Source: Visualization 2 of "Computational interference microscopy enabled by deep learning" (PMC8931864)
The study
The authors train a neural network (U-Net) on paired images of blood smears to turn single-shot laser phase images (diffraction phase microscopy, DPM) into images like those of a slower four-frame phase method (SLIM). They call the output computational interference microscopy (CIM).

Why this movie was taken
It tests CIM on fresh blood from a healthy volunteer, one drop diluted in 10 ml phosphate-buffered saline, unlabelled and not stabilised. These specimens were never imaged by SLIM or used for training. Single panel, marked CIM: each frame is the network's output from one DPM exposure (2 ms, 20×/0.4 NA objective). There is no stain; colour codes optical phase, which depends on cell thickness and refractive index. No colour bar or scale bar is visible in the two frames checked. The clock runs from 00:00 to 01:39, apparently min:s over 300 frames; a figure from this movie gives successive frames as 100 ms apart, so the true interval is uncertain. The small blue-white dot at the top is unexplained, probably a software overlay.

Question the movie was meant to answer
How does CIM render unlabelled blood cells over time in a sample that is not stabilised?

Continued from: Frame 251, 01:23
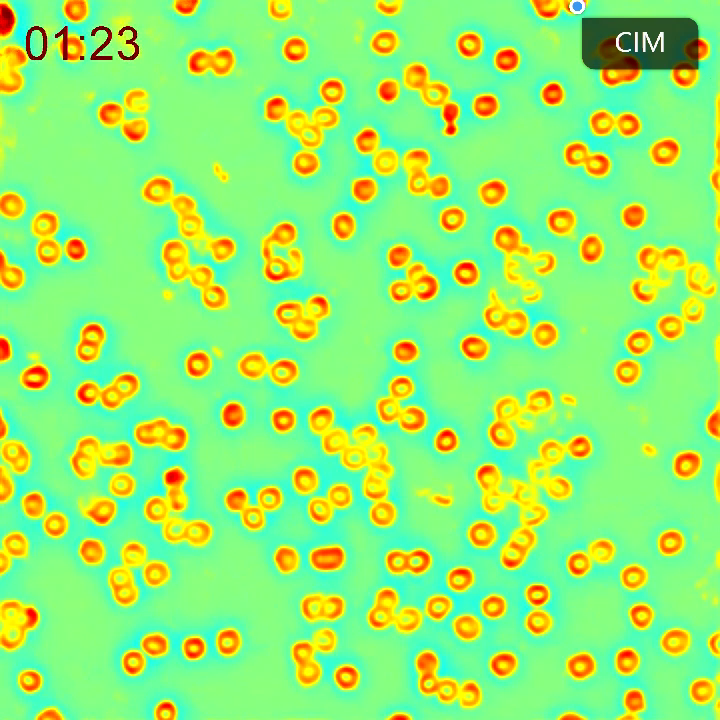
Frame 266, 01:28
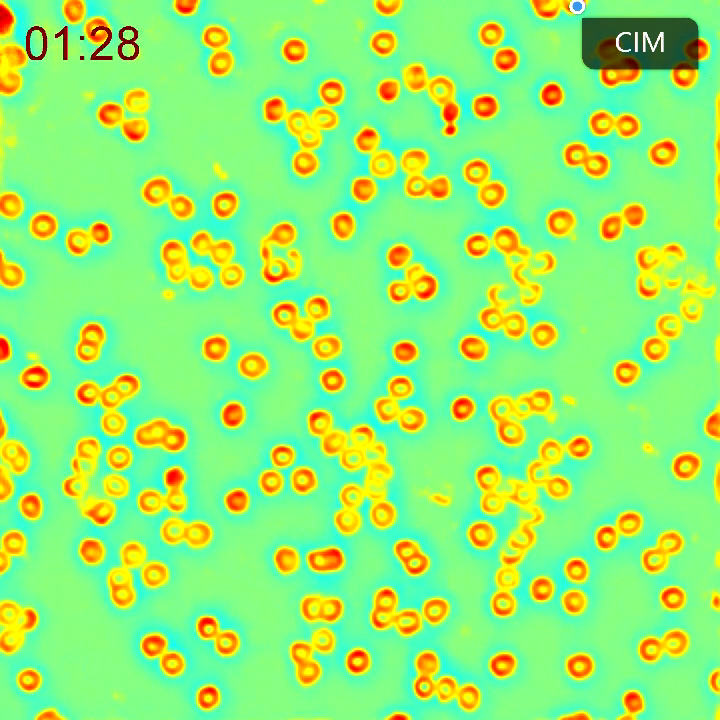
The steady, diagonal flow is now rolling loose red cells round stuck ones in a shared sense. In at least three pairs, the upstream disc climbs from its partner's side toward its upper flank while the partner barely moves; one swings a near quarter turn, and another ends partly overlapping. A fourth drifter docks beside a stuck disc, then begins the same climb. That shared direction points to drag guided by the obstacle. Close contact throughout leaves room for weak adhesion, but doesn't require it.

Elsewhere, a touching pair slides off a stuck disc and stays together, while another drifts into the lower central cluster, turning more upright. Two discs that were apart arrive together below a hazy column and extend it edge to edge. One disc leaves a stuck neighbour for a trio about two cell widths away, with another following.

Stuck cells show no general lean, so drag remains gentler than in the 00:21 surge. The horseshoe cluster and knobbed body hold, without clear crenation or lysis in isolated cells.

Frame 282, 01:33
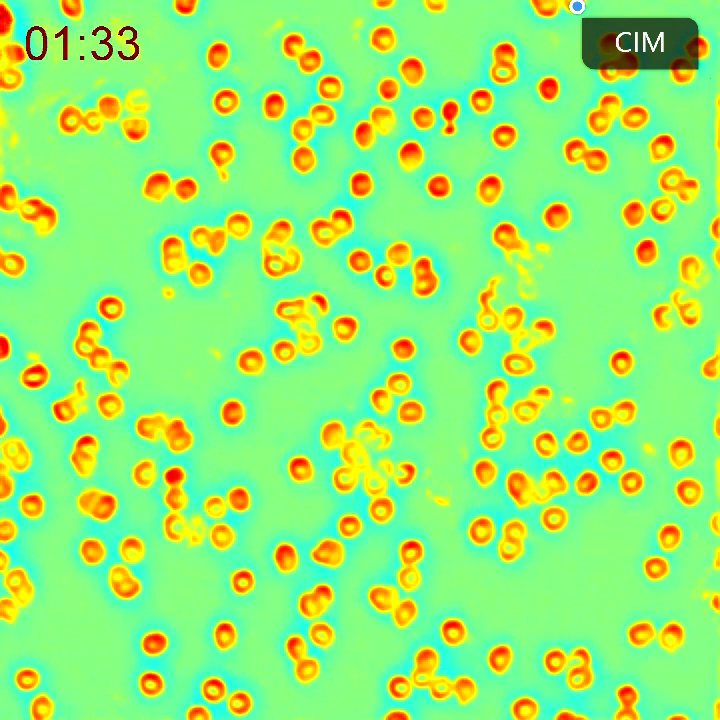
A second surge of flow is probably now pulling on the stuck red cells, after about five seconds of gentle, diagonal drift. During the drift, an upstream disc rolls over its nearly fixed partner, from its upper flank on one side to the other, and the lowest disc of a hazy column detaches.

Then, between two successive frames a third of a second apart, many stuck cells shift toward the top of the field, typically by about a sixth of a cell width and up to a quarter, and phase piles up on that side of their rings. Particles on the glass stay put, ruling out stage movement. As at 00:21, bodies held by a small contact could be tilting or stretching; their displacement is about two thirds of that earlier one, which suggests weaker drag. Loose cells are rearranged too far to trace.

The horseshoe cluster compacts again, while the knobbed body and the compact, dimple-free one barely respond, perhaps because they are stiffer or more firmly held. One disc's apparent tail coincides with a stationary particle, so overlap is likelier than a membrane tether.

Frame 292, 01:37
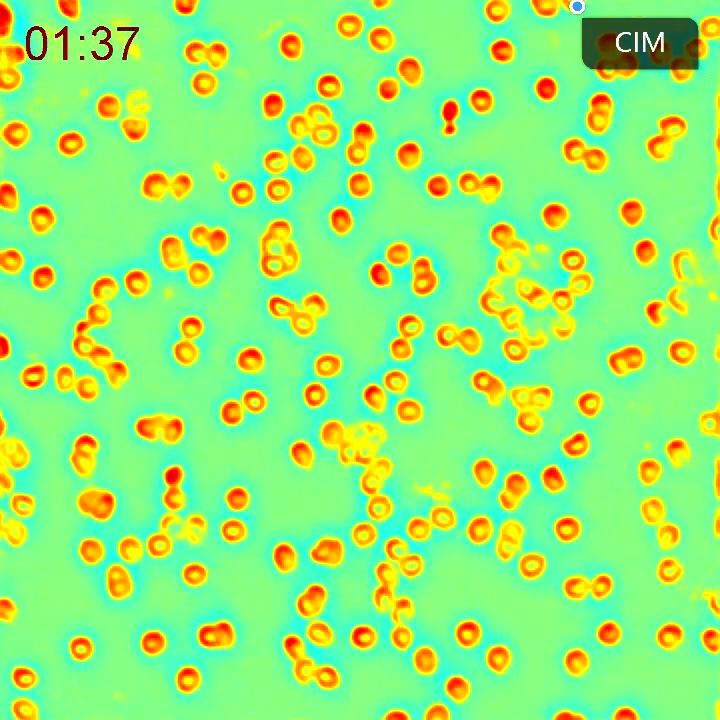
The stuck red cells recover from the second surge, then are probably pulled by a third. By about a second later, their bodies have mostly slipped back and their rings have evened out, so this deformation also reverses. For the next two seconds or so, loose discs only creep sideways: one inches away from a stuck trio, and others line up below a hazy column and lengthen it.

Then, again between two successive frames, many stuck cells lean toward the top of the field by up to roughly a quarter of a cell width, with lopsided phase, and they stay leaning in the next frame. Their bodies also shift sideways by about a tenth of a cell width, against the earlier drift. The loose discs that can still be matched move the same way, toward the top and back sideways, by nearly two cell widths in a third of a second. So the fluid has reversed its sideways direction and the pull is sustained rather than momentary. The column breaks up and a long chain appears below the central cluster, but most loose cells moved too far to trace, so its origin is unclear.

The disc with the apparent tail has gone and its particle remains, supporting overlap over a membrane tether. The knobbed and compact, dimple-free bodies again barely respond. Isolated cells show no clear crenation or lysis.

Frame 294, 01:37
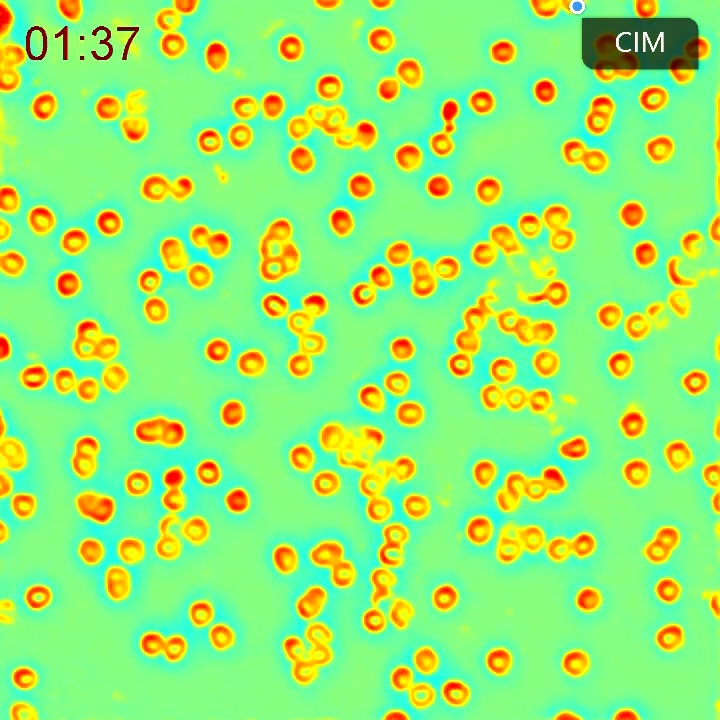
The third surge is slowing only gradually, and the stuck red cells are still leaning. Within less than a second, by the clock, their bodies slip back toward the bottom of the field by only about a twentieth of a cell width, and their rings do not become more even overall: about half or more remain lopsided. This differs from the 00:21 surge, when most rings had recovered within just over a second, and suggests that drag persists.

Loose discs, now traceable again, support that. They travel diagonally, toward the top of the field and sideways in the reverse of their earlier drift. Some cover about two and a half cell widths, others nearer one. One passes round the side of a stuck disc and moves on; another leaves its stuck neighbour and stops beneath the knobbed body, which does not budge. Two more dock below a stuck trio and lengthen it into a column. The long chain below the central cluster loses side members, and one disc there rolls from its neighbour's lower flank to above it. That chain was therefore at least partly loose. Isolated cells show no clear crenation or lysis.

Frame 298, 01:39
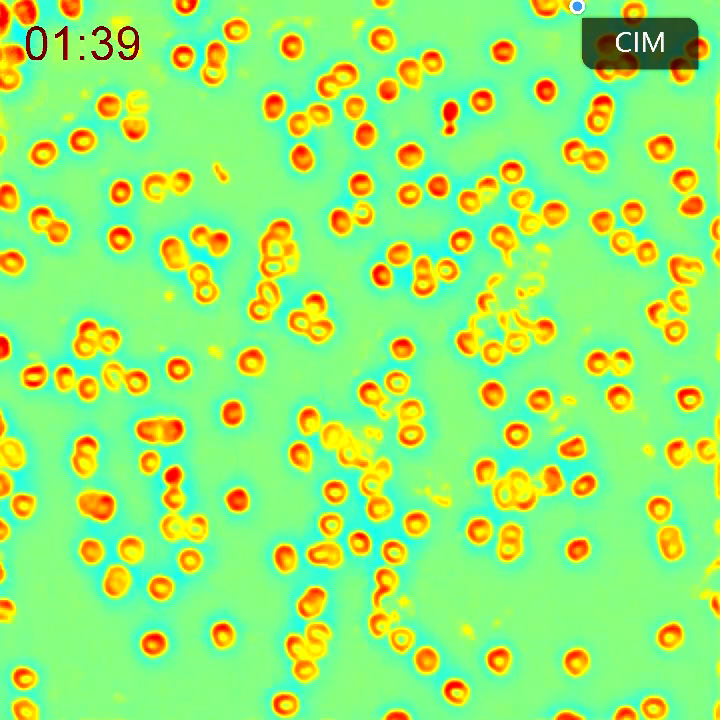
The flow is pulsing again rather than simply dying away. The loose red cells slow to a creep, then speed up toward the top of the field and slightly sideways, still in the reverse of their earlier drift. Many cover two to three cell widths in little more than a second, most of it in the last half. The stuck cells follow this rhythm: their lean eases a little during the creep, then returns as the pulse arrives, with about half again lopsided. Their offset matches that late in the third surge, so the renewed drag is probably similar and they have not yet returned to rest.

Contacts turn over quickly. The middle disc slips out of a row of three while both outer discs hold, and the disc beneath the knobbed body slides past it. Another disc leaves the foot of a short column to rest beside a stuck disc, which now looks narrow and elongated, perhaps tilted. A lone drifter docks under a held neighbour, and others pile into the lower hazy cluster.

To the end, glass adhesion decides which cells stay, and isolated discs keep their form without clear crenation or lysis. That covers under two minutes by the clock, so slower changes remain untested.

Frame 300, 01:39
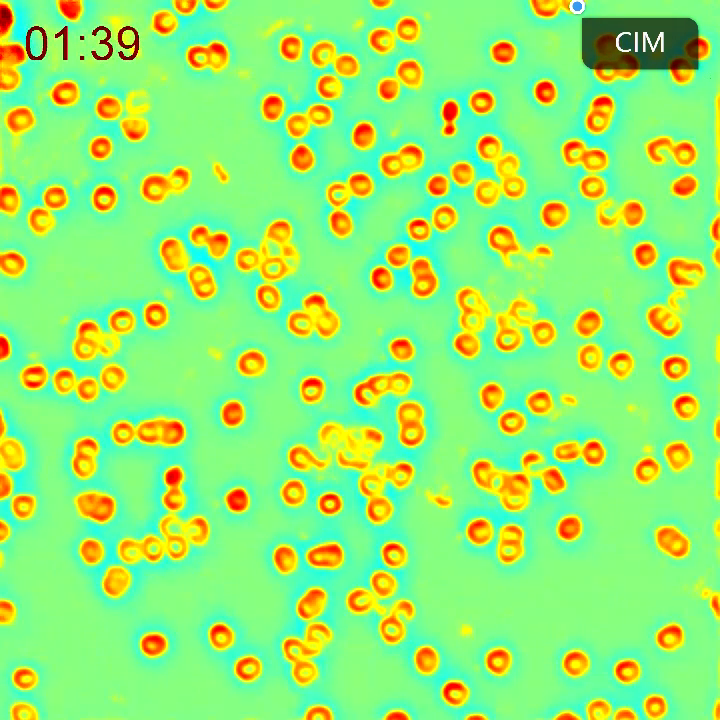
The latest pulse is already fading in these last moments. The free red cells still travel diagonally, toward the top of the field and in the reversed sideways direction, by up to roughly two and a half cell widths, but many cover clearly less ground in the second half than in the first. The stuck cells keep their grip but still lean: their bodies sit about a tenth of a cell width toward the top of the field and to the downstream side of their earlier positions, and just under half have lopsided rings. The movie therefore ends before they have returned to rest.

Free discs pass between and around stuck ones. One slips between two held neighbours without visibly dislodging either. Two others swing up the flank of a stuck disc, and in the open area beside the lower hazy cluster one disc leaves a held partner as another comes up to its side. Two more settle into a gap below the compact, dimple-free body's group, completing a row. Contact therefore permits sliding, with weak adhesion possible but unnecessary.

As that hazy cluster rearranges, several clearer rings emerge, again favouring reconstruction error over haemoglobin loss. The knobbed body holds, and isolated cells end without clear crenation or lysis.

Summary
Red cells have no motility of their own, so flow and adhesion decide where they go. Cells gripping the glass stay, while the saline carries the rest past, around and between them. By 00:12 this split is clear. Gentle drift, mostly sideways or diagonal and nearly twice as fast for some seconds around 00:51, then repeatedly breaks and remakes edge-to-edge groups, with discs rolling around stuck neighbours (01:12–01:28).

Probable surges at 00:21, 01:33 and 01:36–01:37 each begin between two successive frames, moving stuck bodies toward the top of the field by about a quarter of a cell width at 00:21 and a sixth in the later two, and making their phase lopsided. The cells regain even rings after the first two (00:26 is a good comparison), though bodies displaced at 00:21 return only part of the way at first. With the third surge the sideways flow reverses and the drag pulses on, so many stuck cells are still displaced and lopsided in the last frame. The discs' flexible spectrin skeleton would allow stretching and recoil, but tilting fits too. Most isolated cells keep their rims and dimples, without clear crenation or lysis.

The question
The movie answers this partly. CIM follows unlabelled, moving red cells well when they are isolated: rims, dimples and stationary particles stay recognisable at 00:00, 00:26, 01:04 and 01:28. It also shows transient lopsidedness during surges. Single-shot capture probably helps, because each image comes from one exposure.

Rendering is weaker in crowds. At 01:04, 01:28 and 01:39 some clustered cells appear as faint or broken rims, and others regained full rings when they separated. With no SLIM or raw DPM images alongside, phase accuracy and network-made detail cannot be checked. Rearrangements at the surge onsets could not be traced between frames, a gap in the recording there cannot be excluded, and the uncertain frame interval leaves speeds unsettled.

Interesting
1. Stuck cells yield and recover while staying attached (00:21–00:26, 01:33–01:36). A small adhesion patch could let the body stretch or tilt downstream. Rings mostly even out within one to two seconds by the clock, inside the range of 0.1–3 s time constants measured for red cells squeezed for up to two minutes [PMC5324053], so the pace may reflect the cells or the fading flow. I am confident of reversible displacement, not of its mechanism. Controlled flow with side-view or confocal imaging and interference reflection microscopy of the contact would separate these.

2. The knobbed body and the compact, dimple-free body hold their places and barely respond to surges; a compact, high-phase body is already visible at that site at 00:00. They could be stiffer, rounded or more broadly attached cells, or overlapping objects. Persistence is clear, identity is not. Membrane staining, three-dimensional phase imaging and micropipette aspiration would test this.

3. Discs roll around stuck partners while staying close (01:12, 01:28), and touching pairs can travel together (01:18). Weak adhesion may assist, but streamlines alone could suffice; I am moderately confident of the rolling and unsure of adhesion. Varying shear and plasma content, with inert particles as controls, could distinguish them.

